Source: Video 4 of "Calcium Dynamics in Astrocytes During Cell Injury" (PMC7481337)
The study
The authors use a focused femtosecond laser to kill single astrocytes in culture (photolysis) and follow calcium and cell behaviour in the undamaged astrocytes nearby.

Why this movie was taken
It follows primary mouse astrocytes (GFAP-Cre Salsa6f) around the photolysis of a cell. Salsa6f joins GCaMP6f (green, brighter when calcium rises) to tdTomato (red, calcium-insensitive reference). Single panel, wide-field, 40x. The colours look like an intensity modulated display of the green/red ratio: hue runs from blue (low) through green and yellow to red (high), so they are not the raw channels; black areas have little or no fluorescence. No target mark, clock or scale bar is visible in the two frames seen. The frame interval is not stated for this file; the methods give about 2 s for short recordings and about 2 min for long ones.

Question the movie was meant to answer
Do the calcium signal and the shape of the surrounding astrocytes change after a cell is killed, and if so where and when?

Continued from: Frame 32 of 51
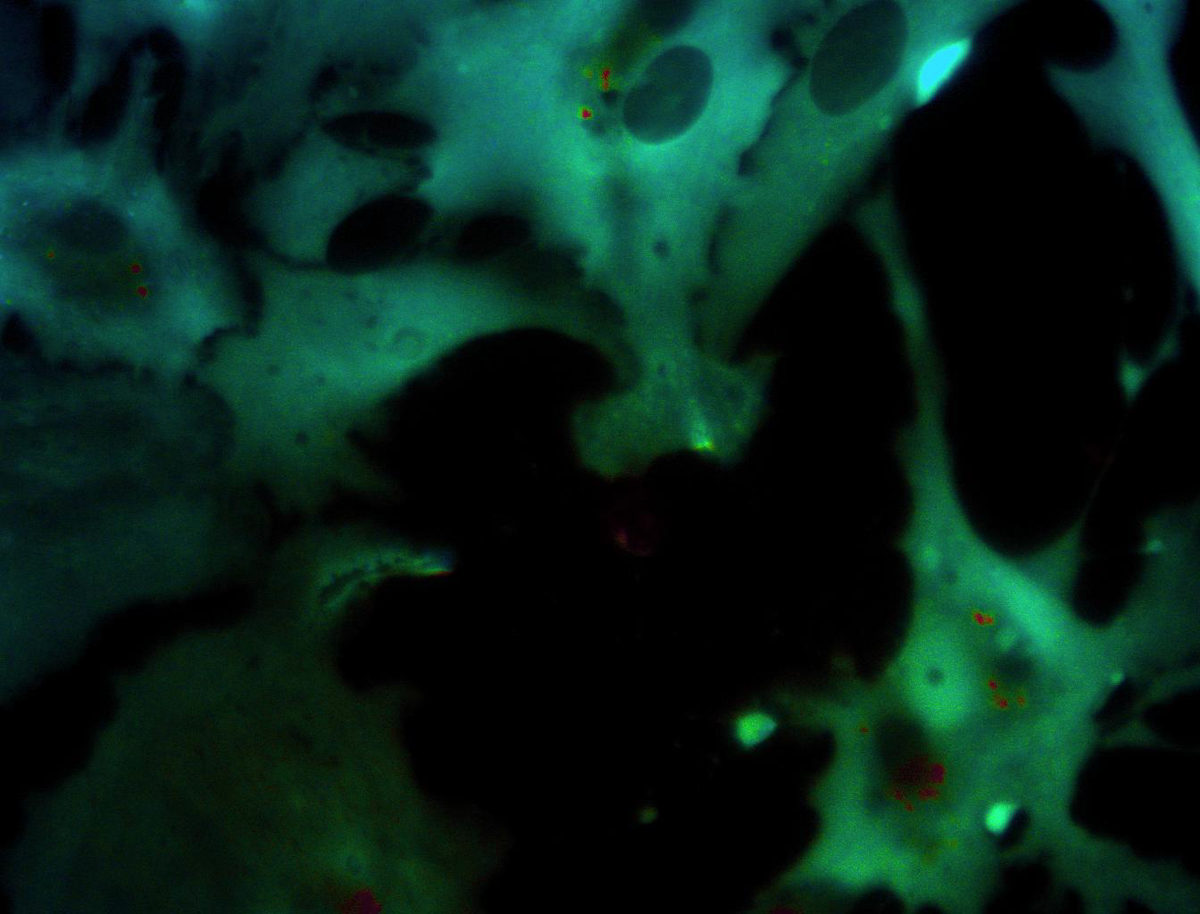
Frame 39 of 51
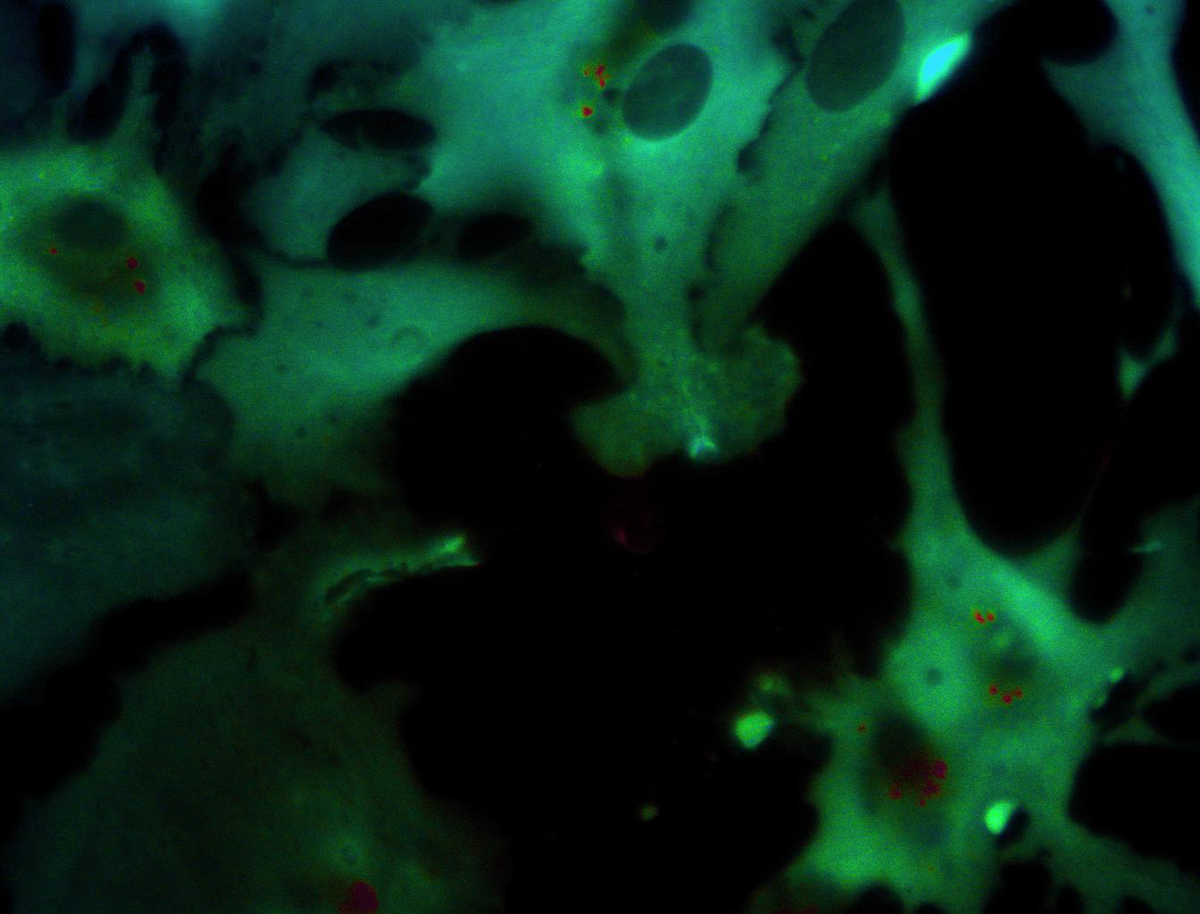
The large astrocyte above the dead cell is now spreading sideways into open space rather than toward the remnant. Its lamella on the side nearest the elongated neighbour first pushes out an angular corner, then fills into a broad, rounded lobe, while the opposite lobe barely moves. This is probably branched-actin protrusion, and its direction favours release of free space over attraction to debris, though soluble cues remain possible. The bright ridge between the lobes persists, probably as a thick fold where the front advances little. The remnant is still not engulfed.

The lower-left astrocyte's process lengthens again slightly. The right-hand neighbour's thin lamella widens into the gap, carrying a few small folds, so spreading is not limited to the astrocyte above.

The lower-left astrocyte rises again at frame 34, most strongly toward its gap-facing end. The upper-left astrocyte, well away from the gap, then shows a cell-wide calcium rise at frame 37, falls back, and rises again at frame 39. Neighbours do not follow either cell, which fits cell-autonomous ER release better than a renewed injury wave. The spreading lamella shows no comparable rise.

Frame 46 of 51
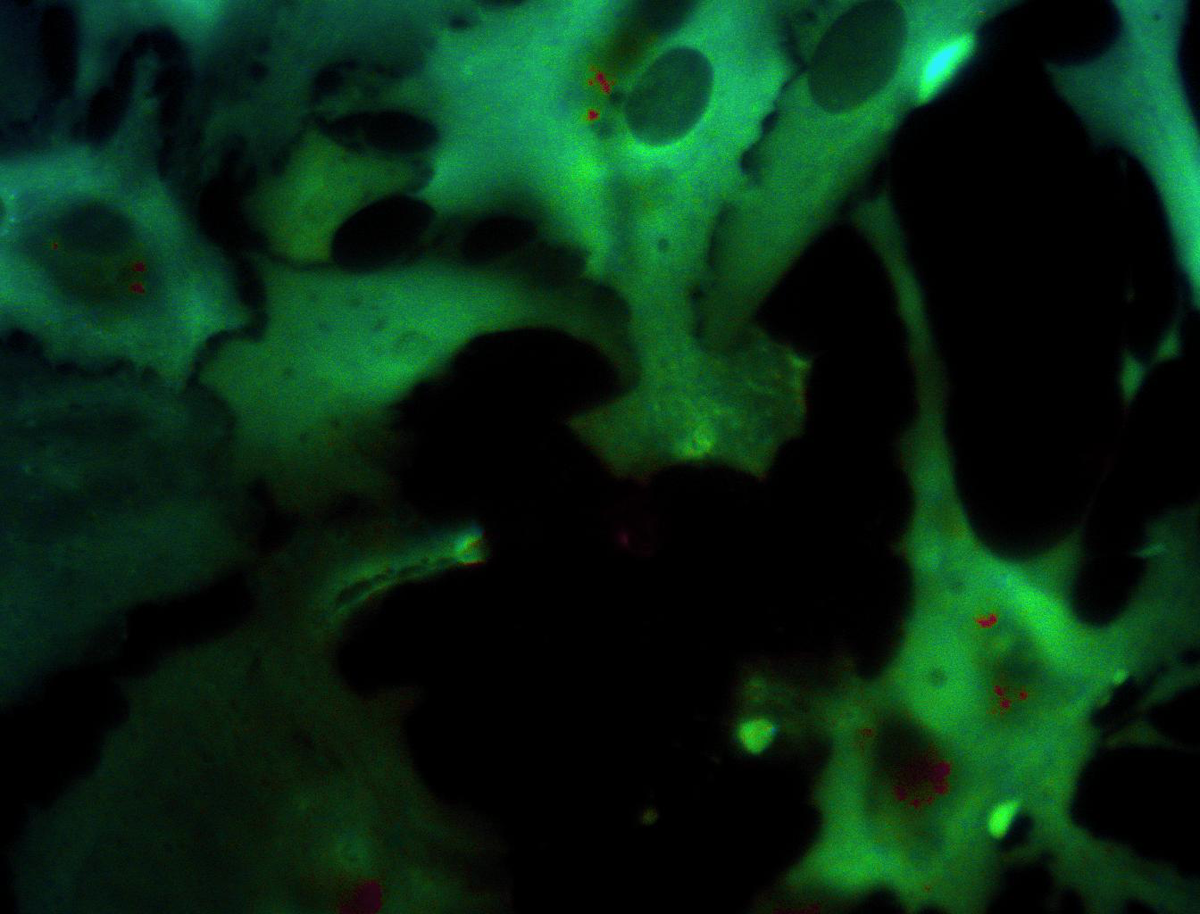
The large astrocyte above the dead cell reshapes its front and makes one small further advance. Its rounded lobe becomes angular and its lower corner moves slightly into the gap, while the notch between the lobes partly fills around frames 42–43, adding about a seventh to the lamella's area. The front then spans two corners as a shallow concave arc, as expected if actomyosin tension pulls the membrane between adhesion points. The bright ridge thickens, then disperses into the lamella, probably a ruffle flattening as its cytoplasm is redistributed. The remnant grows fainter but remains outside.

The tip of the lower-left astrocyte's process brightens and gains slightly, and the right-hand neighbour's thin, folded lamella continues to widen.

The upper-left astrocyte drops quickly from its calcium rise and shows a weaker rebound at frame 43. The lower-left astrocyte rises over frames 42–43, and the sharply bounded upper-left cell or process rises at frame 42 and again at frame 46. Two or three cells being active within two frames hints at coordination, but their neighbours stay low and later peaks separate, so chance overlap is equally possible. One ratio shift across the whole layer at frame 44, including debris, is probably a display change.

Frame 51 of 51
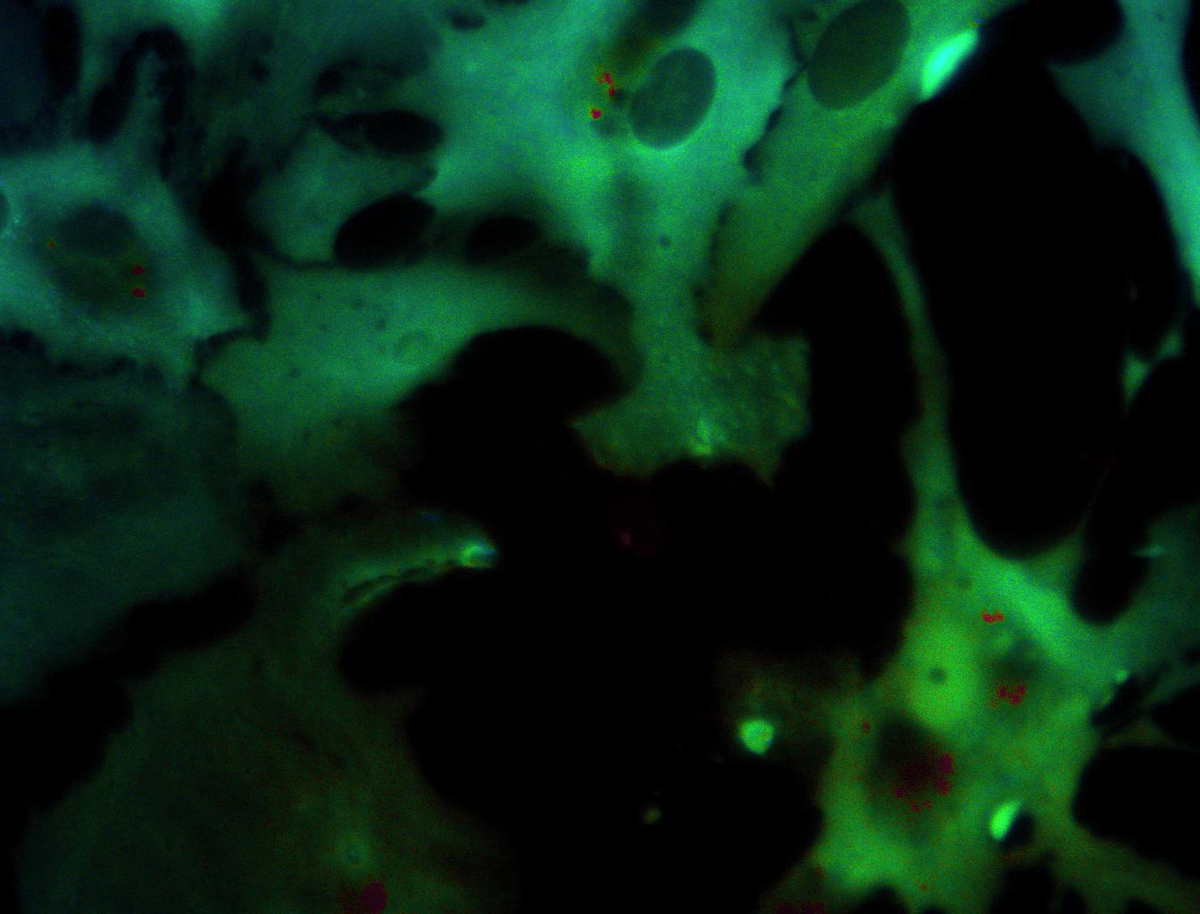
The right-hand astrocyte starts a new calcium rise just as the recording ends. Its body and lower processes shift to a higher ratio mainly in the last frame, while most of the layer stays low, so a display change alone is unlikely. The elongated astrocyte also rises slightly, most at its lower end, and the lower-left one may rise weakly. A thin process links the neighbourhoods of the right-hand and elongated cells, so gap-junction or ATP signalling could connect them, but coincident spontaneous ER release is equally possible and the recording stops before any spread or recovery. The sharply bounded upper-left cell falls back to low within one frame, another brief, solitary event.

The large astrocyte's lamella barely advances: its far side straightens, its bright ridge persists and its edge shifts slightly, as if protrusion and retraction nearly balance. The right-hand astrocyte's thin lamella now surrounds a piece of debris at the gap's edge. The remnant is not engulfed and most of the vacated area stays open. Overall, the injury is followed by a brief calcium response in many neighbours, then slower ruffling, vacuole formation and limited spreading from several sides, while single cells keep producing separate calcium rises.

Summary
Salsa6f reports cytosolic calcium, which resting astrocytes keep low by pumping it into the ER and out of the cell. The layer is mostly quiet before frame 7, apart from one upper-left rise at frame 5. At frame 7 the central and lower-left astrocytes rise; at frame 8 the central ratio climbs steeply as its cytoplasm dims, and by frame 9 it has lost most of its probe, as expected if its membrane was torn. The flanking, elongated, left-hand and some more distant astrocytes rise at frame 8 and are near baseline by frame 9. ATP release or gap-junction IP3 could carry this signal; the movie does not test either. From frames 10–11, neighbours ruffle where they face the dead cell, and so does one distant cell soon after; by frame 18 vacuoles have formed, which later shrink. The large astrocyte above spreads into the vacated area, mostly before frame 32; the lower-left astrocyte gains similar ground and the right-hand one less. The remnant is never engulfed and most of the gap stays open. Calcium rises recur in single cells to the end. At the probable 2 min interval, the movie lasts about 100 min.

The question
Yes, both change, but the movie answers only partly. Calcium rises in many astrocytes at frame 8, bordering and more distant, and falls back by frame 9; the large astrocyte above shows no clear cell-wide rise. Afterwards, rises recur in the upper-left (frames 10–11, 37, 39, 43), sharply bounded (18, 25, 42, 46), lower-left (19, 23–24, 26, 32, 34, 42–43) and right-hand cells (17, 51). The authors' caption reports more frequent calcium spikes, but seven baseline frames with two events before the main response are too few to confirm that here. In a related astrocyte line, killing one cell lowered spike frequency (PMC9364045). Shape changes follow the peak: ruffles by frames 10–11, vacuoles by frame 18, then spreading that slows late. Cause is not shown: there is no laser mark, unirradiated control or confirmed interval. Brief layer-wide ratio shifts and a slow upward drift that includes debris, probably bleaching or display, limit small calcium readings.

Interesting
First, the large astrocyte above shows no clear cell-wide rise yet ruffles and spreads strongly. Spreading may depend on lost contact or free space more than on a calcium peak. The mismatch is fairly clear, but a peak between frames could have been missed. The authors' calcium-free movie also shows neighbours forming ruffle rings after photolysis, so external calcium seems unnecessary. Faster imaging, BAPTA loading and cell removal without lysis would test this.

Second, ruffles close into vacuoles that then shrink steadily; the largest loses over 80% of its area between frames 17 and 39. This suggests macropinocytosis, and a vacuole in a distant cell argues against simple contact with the corpse. I am moderately sure. Fluorescent dextran with or without EIPA would test uptake, and labelling the target cell would reveal phagocytosed debris.

Third, the lower-left astrocyte, active once before the main response, fires repeatedly from frame 19 while it extends into the gap, and its fastest extension coincides with its rise at frames 23–24. This may be sensitisation by injury, a response to free edge, or spontaneous ER release. The events are clear; their link to injury or movement is not. Long pre-injury recordings, IP3R2-deficient astrocytes and purinergic blockers would separate these.

